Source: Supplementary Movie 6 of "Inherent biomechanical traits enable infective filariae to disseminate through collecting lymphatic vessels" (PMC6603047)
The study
The authors inject fluorescently labelled infective third-stage larvae (L3) of the rodent filaria Litomosoides sigmodontis into mouse skin and film them in the living animal, to learn how they move through the tissue and leave it.

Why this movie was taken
It belongs to the intravital recordings of larvae in the ear dermis. In an anaesthetised mouse (female BALB/c for these experiments), the inner face of the dorsal ear skin was surgically exposed and stained. Labelled larvae were then injected into the dermis at the ear tip, outside the exposed area. Red: the TRITC label put on the larvae. Green: antibody staining, most likely collagen IV, which marks the basement membrane of blood and lymphatic vessels; the file does not name the stain. Single panel, fluorescence time-lapse. The printed clock runs from 0 to about 62 min over 43 frames, so about 1.5 min apart if evenly spaced. Scale bar 250 µm.

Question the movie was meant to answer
Do injected larvae appear in the exposed part of the dermis, and if so, how do they move there over time?

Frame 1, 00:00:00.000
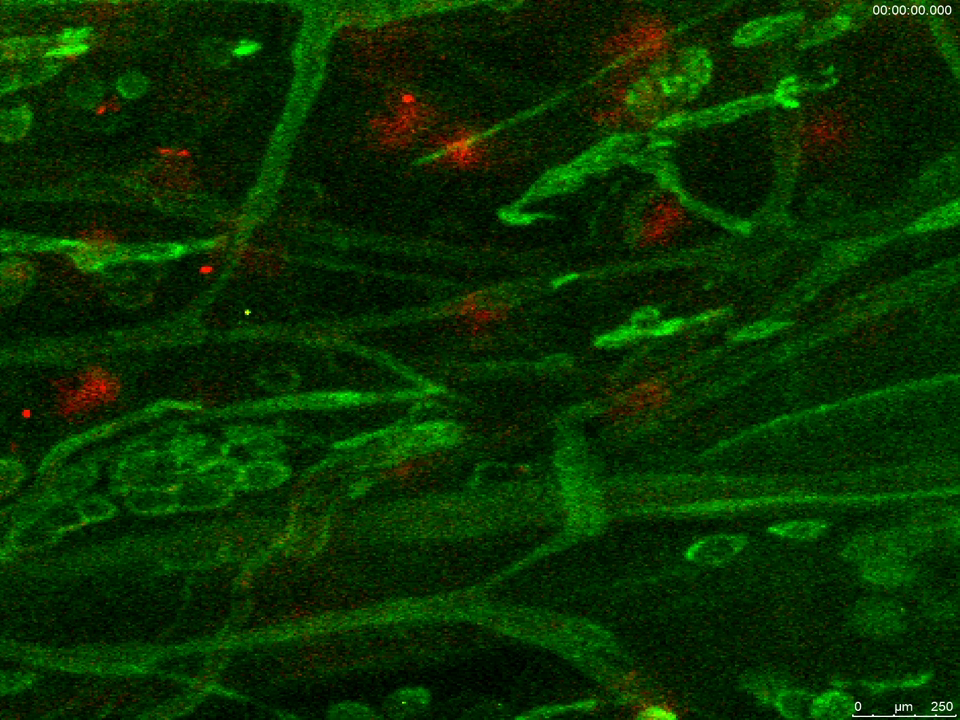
The dermis of the mouse ear is a collagen-rich matrix threaded by blood and lymphatic vessels, and an infective larva must cross it to find a way out. Blood vessels carry flow within a continuous basement membrane. Initial lymphatics, whose basement membrane is less extensive, take up fluid and cells and drain toward collecting vessels. Filarial L3 are muscular worms; L. sigmodontis L3 are about 750 µm long (PMC4844152), and filarial larvae use lymphatics to leave skin. The experiment asks whether larvae placed at the ear tip reach this exposed region, and whether they then travel through matrix or inside vessels.

At time zero the vascular scaffold is in place: the probable collagen IV stain outlines long, branching vessels of varied calibre. In this ear preparation the stain also marks nerve fibres, muscle fibres and adipocytes (PMC3581585), so some straight, dim bands need not be vessels. Clusters of rounded profiles tens of micrometres across are probably adipocytes, each sheathed in its own basement membrane. One irregular, blunt-ended segment could be lymphatic, but the valves and muscle-cell imprints used to tell collecting vessels apart are not clearly resolved here.

No larva is recognisable yet. The TRITC-channel signal consists of compact specks and diffuse patches far shorter than a whole worm. The patches are probably autofluorescent hair follicles or glands, while the specks could be shed label, debris or a worm segment crossing the focal plane; only coordinated movement would identify a larva.

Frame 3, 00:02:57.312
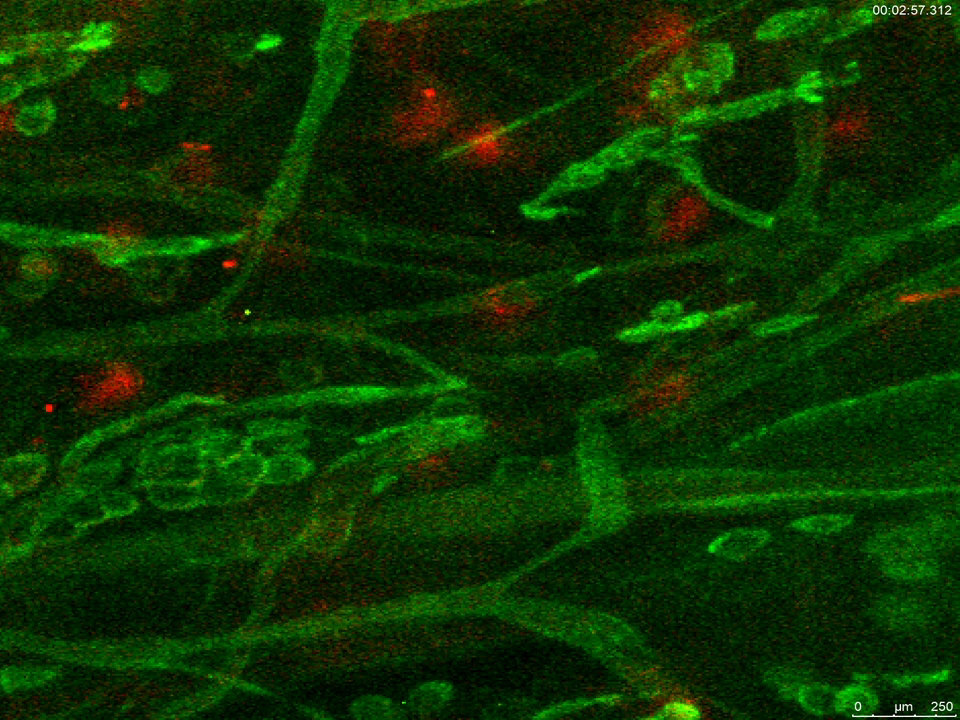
A larva has probably now entered the exposed dermis. A slender, strongly labelled body absent at time zero appears faintly at the field edge by about 1.5 min, then brightens and extends inward. About 150 µm is visible, roughly 20 µm wide, which fits one end of a filarial L3 with the rest outside the field. The tissue drifts the opposite way, so drift did not carry it in; it gained very roughly 60 to 100 µm on the tissue in 1.5 min, unless part of that gain is the worm rising into focus.

Its straight body runs parallel to the long, dim vessel-like bands there, so it is probably following a vessel or aligned matrix, pushed by body-wall muscle. Alignment alone cannot show whether it is inside a lumen.

Most original specks and the diffuse patches keep their positions relative to the vessels, which favours fixed tissue signal or shed label and weakens the idea that a speck was an advancing worm. One tiny speck present in both channels stays put while the dermis shifts by about 50 µm, so it is probably neither tissue nor worm material.

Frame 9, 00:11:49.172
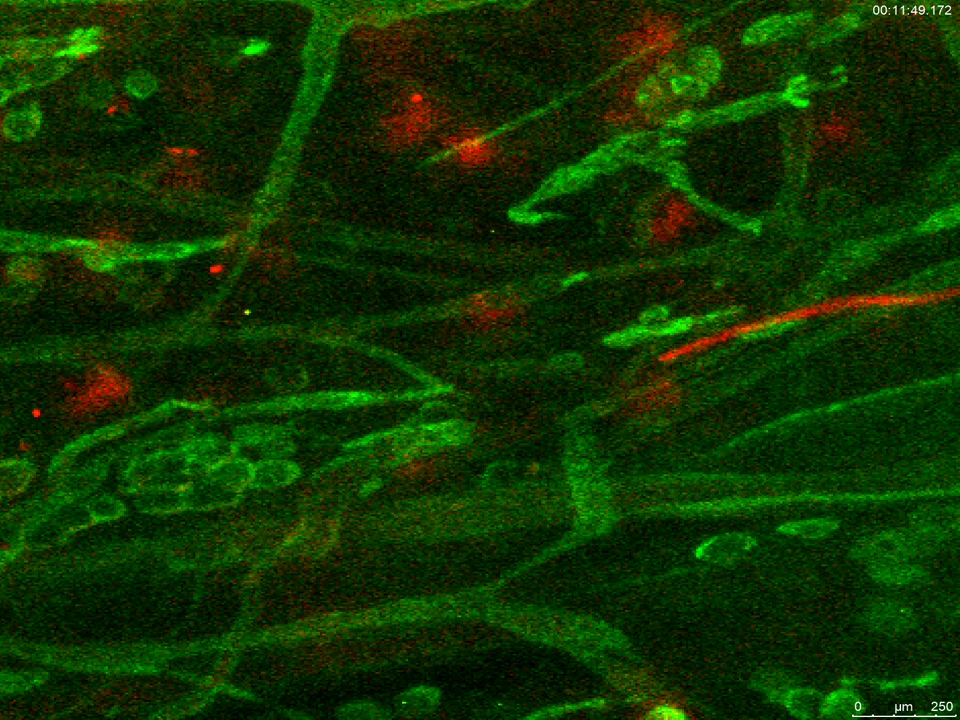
The larva is now unmistakable: a continuous TRITC-labelled worm about 740 µm long in view, still reaching beyond the field. L. sigmodontis L3 are about 750 µm long (PMC4844152), so nearly all of it has probably entered. Its leading end, probably the head, gained roughly 560 µm on the surrounding vessels over 9 min. Most of that came early: about 310 µm in the first 1.5 min, if the tip was already in focus, then about 130 µm. It then nearly stalled, advancing only in steps of about 50 µm separated by pauses.

The front follows the track of its tip, along a dim vessel-like band and between brighter stained segments. The rear half does flex: at about 4.5 and 7.5 min it bows sideways by 10 to 15 µm, less than a body width, and it lies straight in between. Such shallow bending fits body-wall muscle pushing against a snug channel, either a lumen or aligned matrix. No stained wall clearly encloses the worm, so a lymphatic remains possible but unproven. The slowing could reflect a narrowing, denser matrix or a pause in muscle activity. Nearby vessels show no obvious deformation, and the tissue specks move only with the dermis.

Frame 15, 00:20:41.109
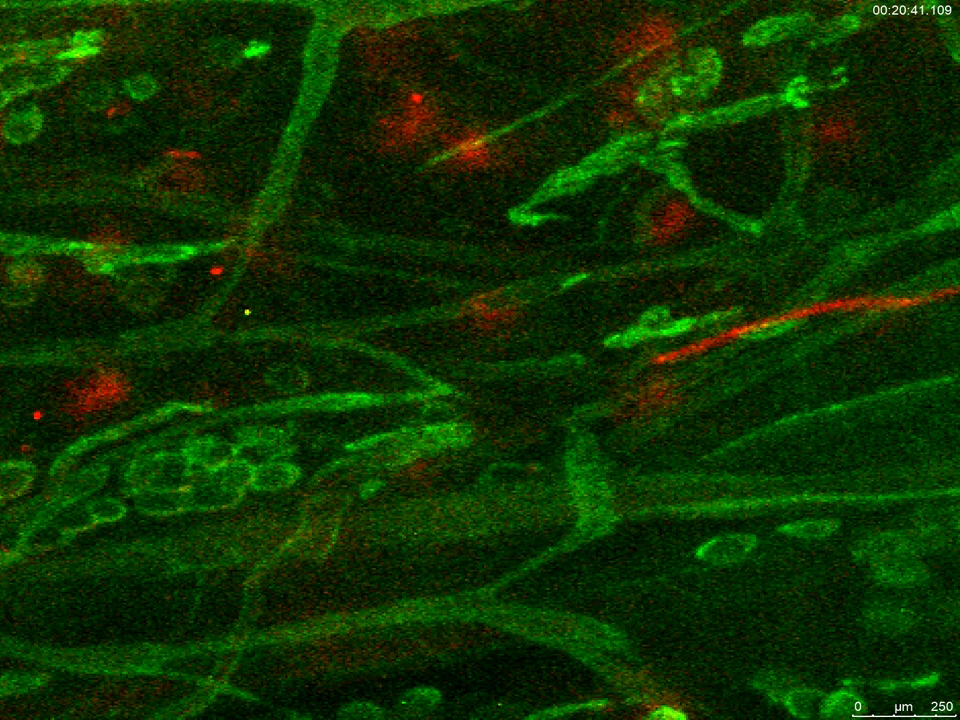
The larva has practically stopped. Over almost 9 min its leading end gains only about 20 µm on the surrounding vessels, roughly one body width and barely above the frame-to-frame jitter, compared with about 560 µm in the previous interval. The near-stall that began earlier is therefore a sustained pause.

The larva neither backs out, turns nor probes sideways, and its body keeps the same gentle curve between the brighter stained segments. Small changes in the bend of its rear half are too slight to count as a propulsive wave. Muscle activity may be low, perhaps because exposed skin is cool, or the head may be blocked by dense matrix or a narrowing; 1.5-min sampling would miss brief contractions that give no net progress.

Nothing here suggests fluid flow is carrying the larva, though a lymphatic location is not excluded. Its label looks slightly weaker while the diffuse tissue patches hold steady, probably from a small focus change. The nearby vessels keep their shape.

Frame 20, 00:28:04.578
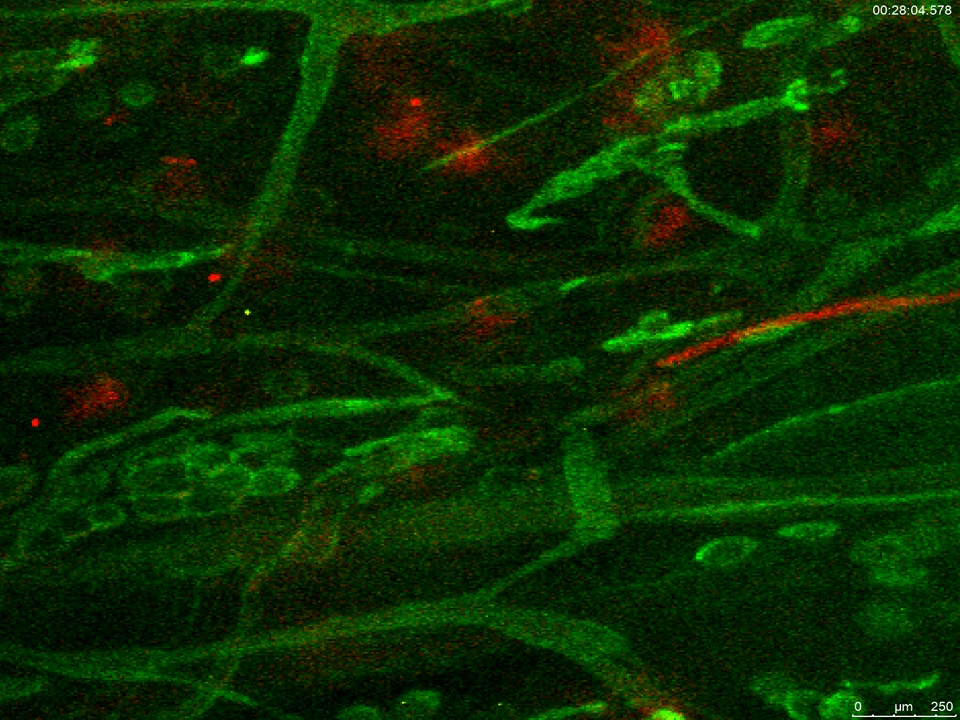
The larva remains parked, so the pause has now lasted more than 16 min. Over these 7.4 min its leading end makes no forward progress relative to the neighbouring vessels. It may even have slipped back by about 10 µm, half a body width, but that is no more than the jitter. The part of its body still in view keeps the same gentle curve, with slight changes in its rear bend and no propulsive wave.

Such a long hold without turning or probing favours low muscle activity or a firm block at the head over a brief rest between strokes; the movie cannot separate these. It also argues against the worm being carried passively along by lymph flow, though it could still be lodged in a vessel.

The tissue specks shift only with the surrounding dermis, which supports their being fixed there. Vessels and probable adipocytes on the side away from the larva look dimmer. Both channels fade along one smooth gradient and the outlines stay unchanged, so local loss of light is more likely than lost basement membrane or a tilt out of focus.

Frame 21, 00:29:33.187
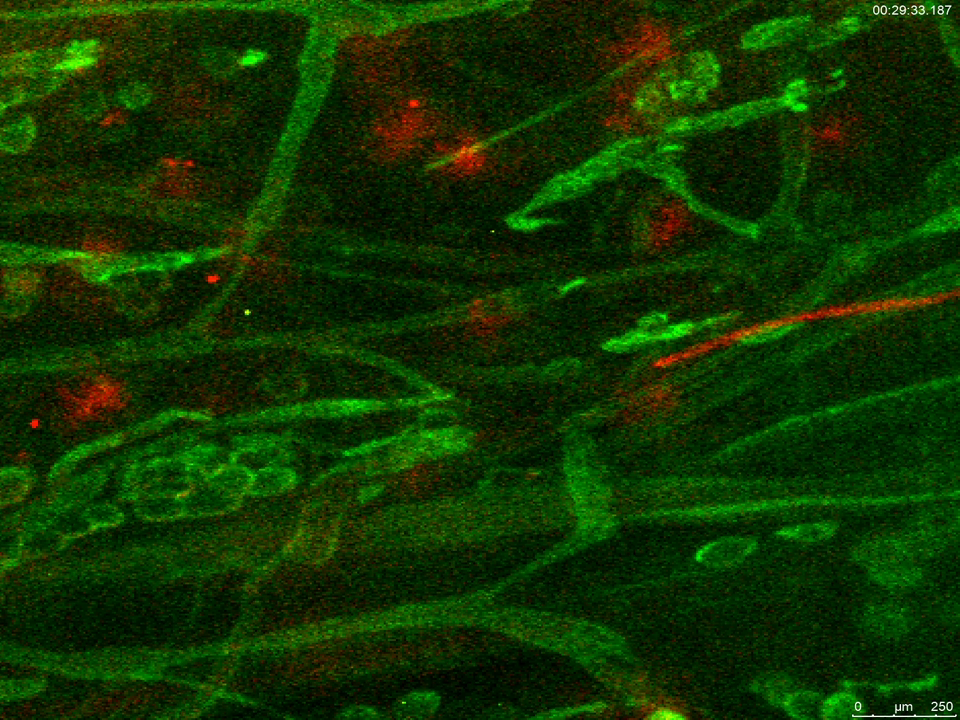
The larva is still parked, now for about 18 min. Over this 1.5 min its leading end gains at most about 10 µm on the neighbouring stained segments, which roughly cancels the apparent slip back noted before. Both shifts are therefore best read as jitter or slight flexing in place, not as crawling. The visible body keeps its gentle curve, and no propulsive wave or sideways probing appears, so this interval does not help separate low muscle activity from a block at the head.

On the side away from the larva, the probable adipocytes and vessel walls regain their brightness, and the diffuse TRITC-channel patches recover with them. The same outlines return within 1.5 min, so the basement membrane was intact and the dimming was probably a brief loss of light there. The tissue specks again move only with the dermis, as fixed label or debris would.

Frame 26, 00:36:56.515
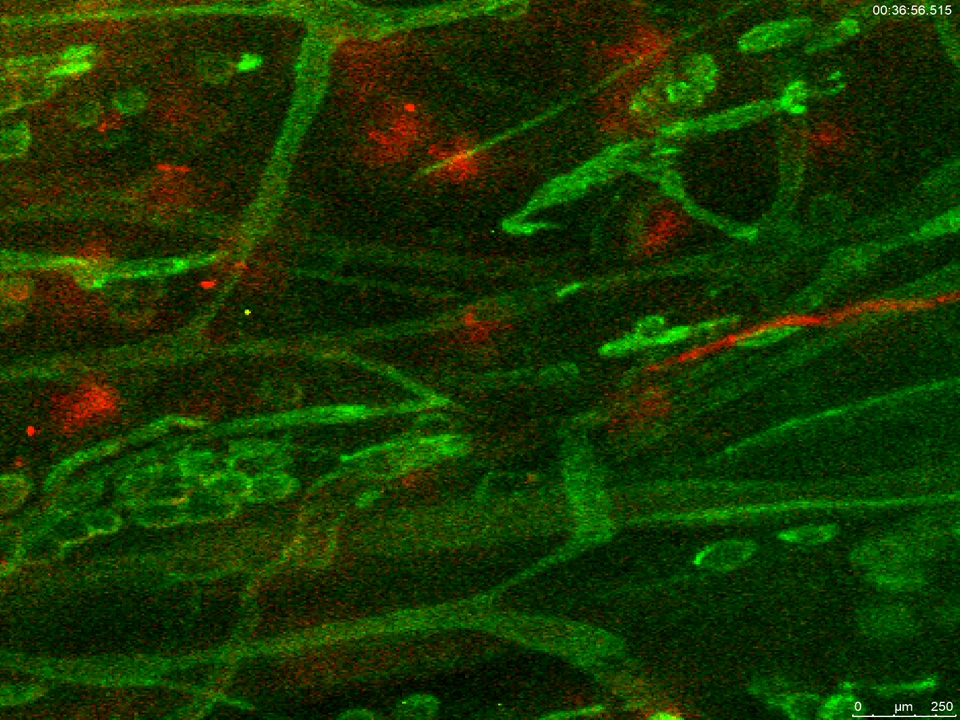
The larva stays parked, so the pause now exceeds 25 min, but it is not motionless. Its leading end creeps by 10 to 20 µm beside the neighbouring bright segment, about one body width or less, with no retreat, turn or sideways probing.

In the last 1.5 min the rear half of the visible body bows sideways by about 20 µm, one body width, while its front stays on the same line. The stained structures beside it hold their places to within about 3 µm, so this is better read as the larva flexing its body wall than as tissue movement. In the same frame the front 100 µm fades although the neighbouring segment does not, so the head end has probably moved a little in depth. A flexing worm is probably alive, and the stop is then more likely to be a restrained or resting front end than loss of vitality. The bend gives no net progress, and low muscle activity and a blocked head both remain possible.

On the side away from the larva, the diffuse TRITC-channel signal has begun to rise steadily, in the patches and between them. Label shed by this worm is an unlikely source at that distance, because the rise is weakest around the worm. The surrounding vessels keep their courses.

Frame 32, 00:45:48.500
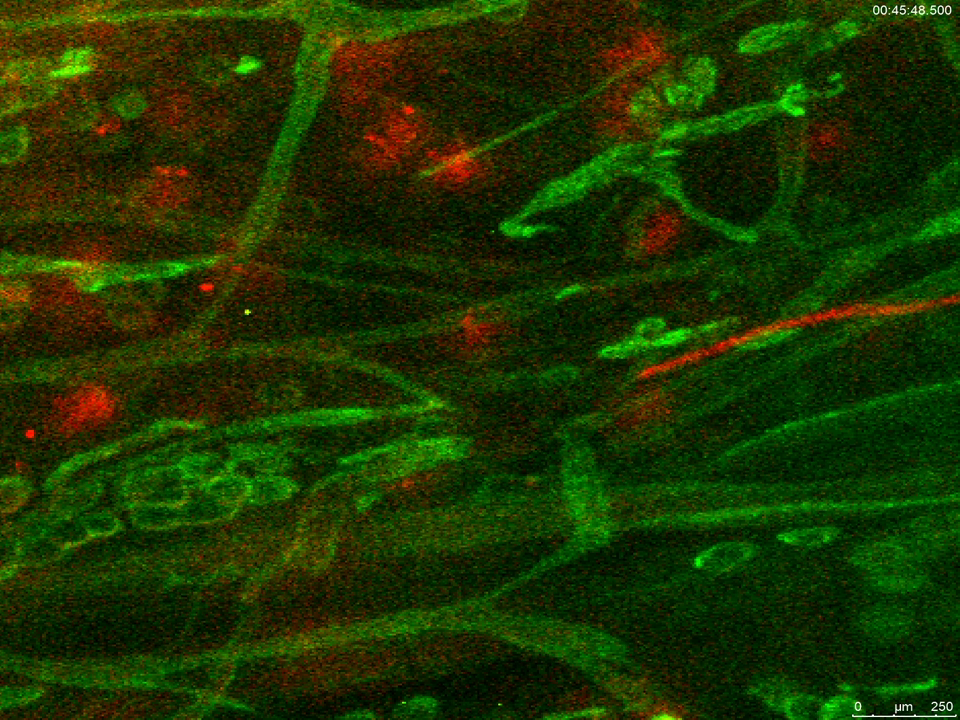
The larva remains parked, now for about 34 min. Over these 9 min its leading end creeps forward by only 10 to 20 µm beside the neighbouring bright segment, about a body width or less, even as the dermis slides slowly beneath it.

Its body is again a smooth, gently curved line, and the faint front portion has regained its label. The earlier bend was therefore brief and reversible, as a body-wall flexion would be, and it won almost no ground. A slighter bend of the rear half, near 41 min, also relaxed. The larva shows no retreat, turn or sideways probing, and its front part keeps to one line throughout.

A front end held on a fixed line while the rear can flex fits tight confinement or a block at the head. Low muscle activity is also possible, because the flexions are few and shallow. Cooling or light exposure could contribute, but the movie tests neither. The neighbouring vessels keep their courses and the tissue specks move only with the dermis, while the diffuse TRITC-channel signal away from the larva keeps rising.

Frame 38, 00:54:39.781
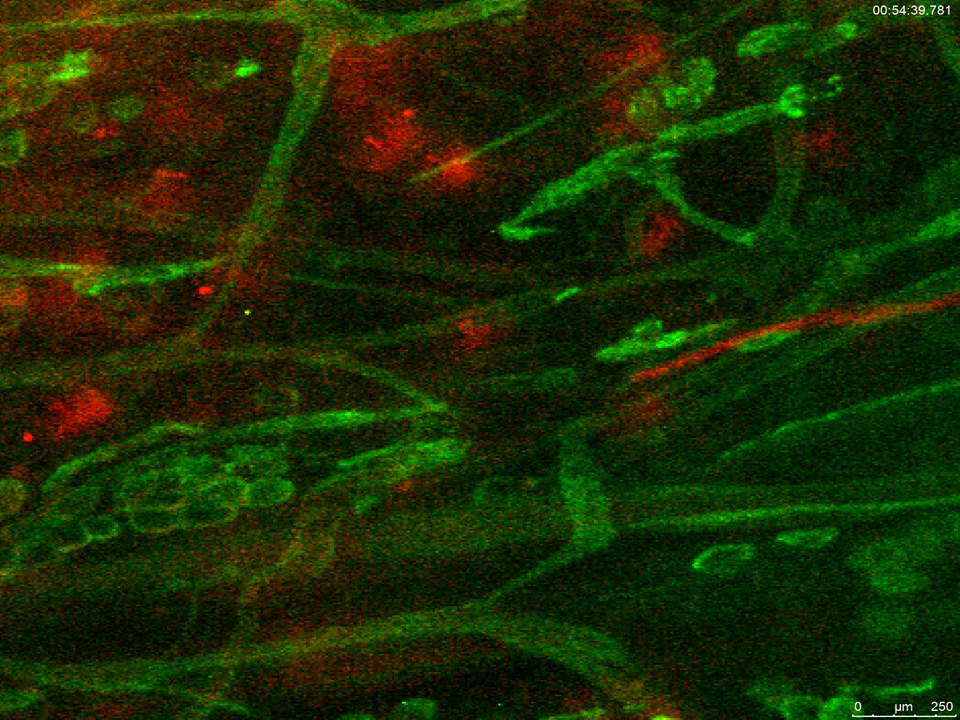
The larva stays parked, now for about 43 min. Over these 9 min its leading end gains at most 10 to 20 µm on the neighbouring stained segments once tissue drift is removed, about one body width or less and too little to count as renewed crawling.

From about 51.5 to 53 min the rear half of the visible body becomes kinked, bowing sideways by 15 to 20 µm, then returns to its smooth curve by the current frame. The stained structures around it stay in place to within about 3 µm and show no matching distortion, so the larva itself is probably flexing. Muscle that can still bend the body suggests a live worm. The front half does not leave its line, so the flexion gives no sustained progress, as expected if the front is tightly confined or lodged; low muscle activity remains possible.

The worm now looks fainter, but the stained tissue dims by about as much across the whole field, so neither loss of label nor a change in the worm's depth is needed. Away from the larva the diffuse TRITC-channel signal continues its overall rise. The neighbouring vessels keep their courses.

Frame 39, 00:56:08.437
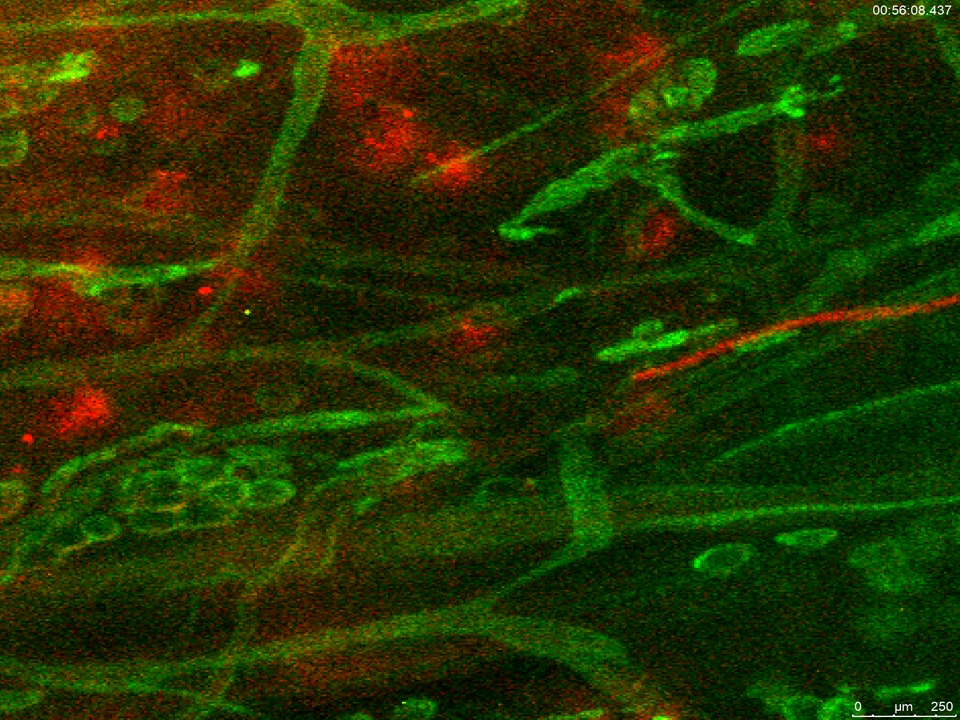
The larva is still parked, now for about 44 min. Over this 1.5 min its leading end stays beside the same bright segment to within about 10 µm, no more than jitter, and its body keeps the smooth, gentle curve, with no kink, retreat or sideways probing.

The worm is again narrow and strongly labelled along its visible length. The stained tissue brightens by a similar fraction across the whole field, so the earlier fading was mostly a change in overall signal and says nothing about label loss. The diffuse TRITC-channel signal away from the larva rises by more than this general recovery, so its slow increase continues.

The rear flexion seen shortly before has not recurred, so muscle activity is at most intermittent. Low activity and tight confinement remain open, and this interval still does not show whether the worm lies in a lumen or in matrix.

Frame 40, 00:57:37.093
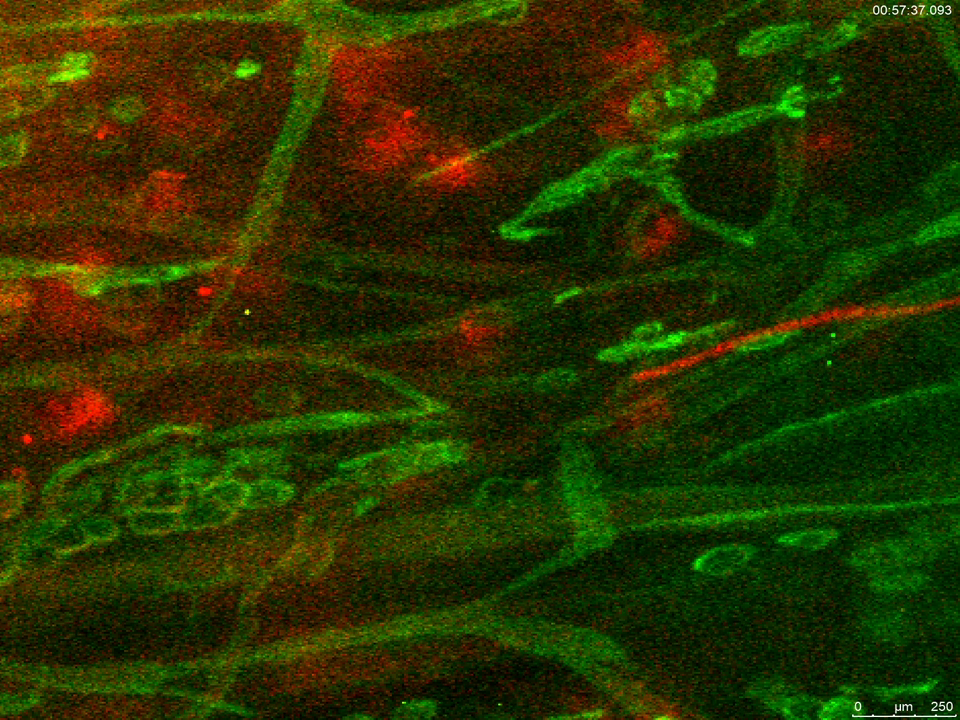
The larva remains parked, now for almost 46 min. Over this 1.5 min its leading end stays level with the end of the neighbouring bright segment, with no measurable gain or retreat, and its body keeps the same gentle curve without kinking or probing.

Its label is essentially unchanged. The diffuse TRITC-channel signal on the side away from the larva rises again by roughly a tenth, while the stained tissue keeps nearly the same overall brightness. The rise is therefore specific to that channel and is not a general change in light. Its source could be tissue autofluorescence or free dye; the movie does not identify it. The tissue specks and patches hold their places beside the vessels.

The pause therefore continues. With no flexing and no advance, this interval does not separate low muscle activity from tight confinement, nor a vessel lumen from aligned matrix.

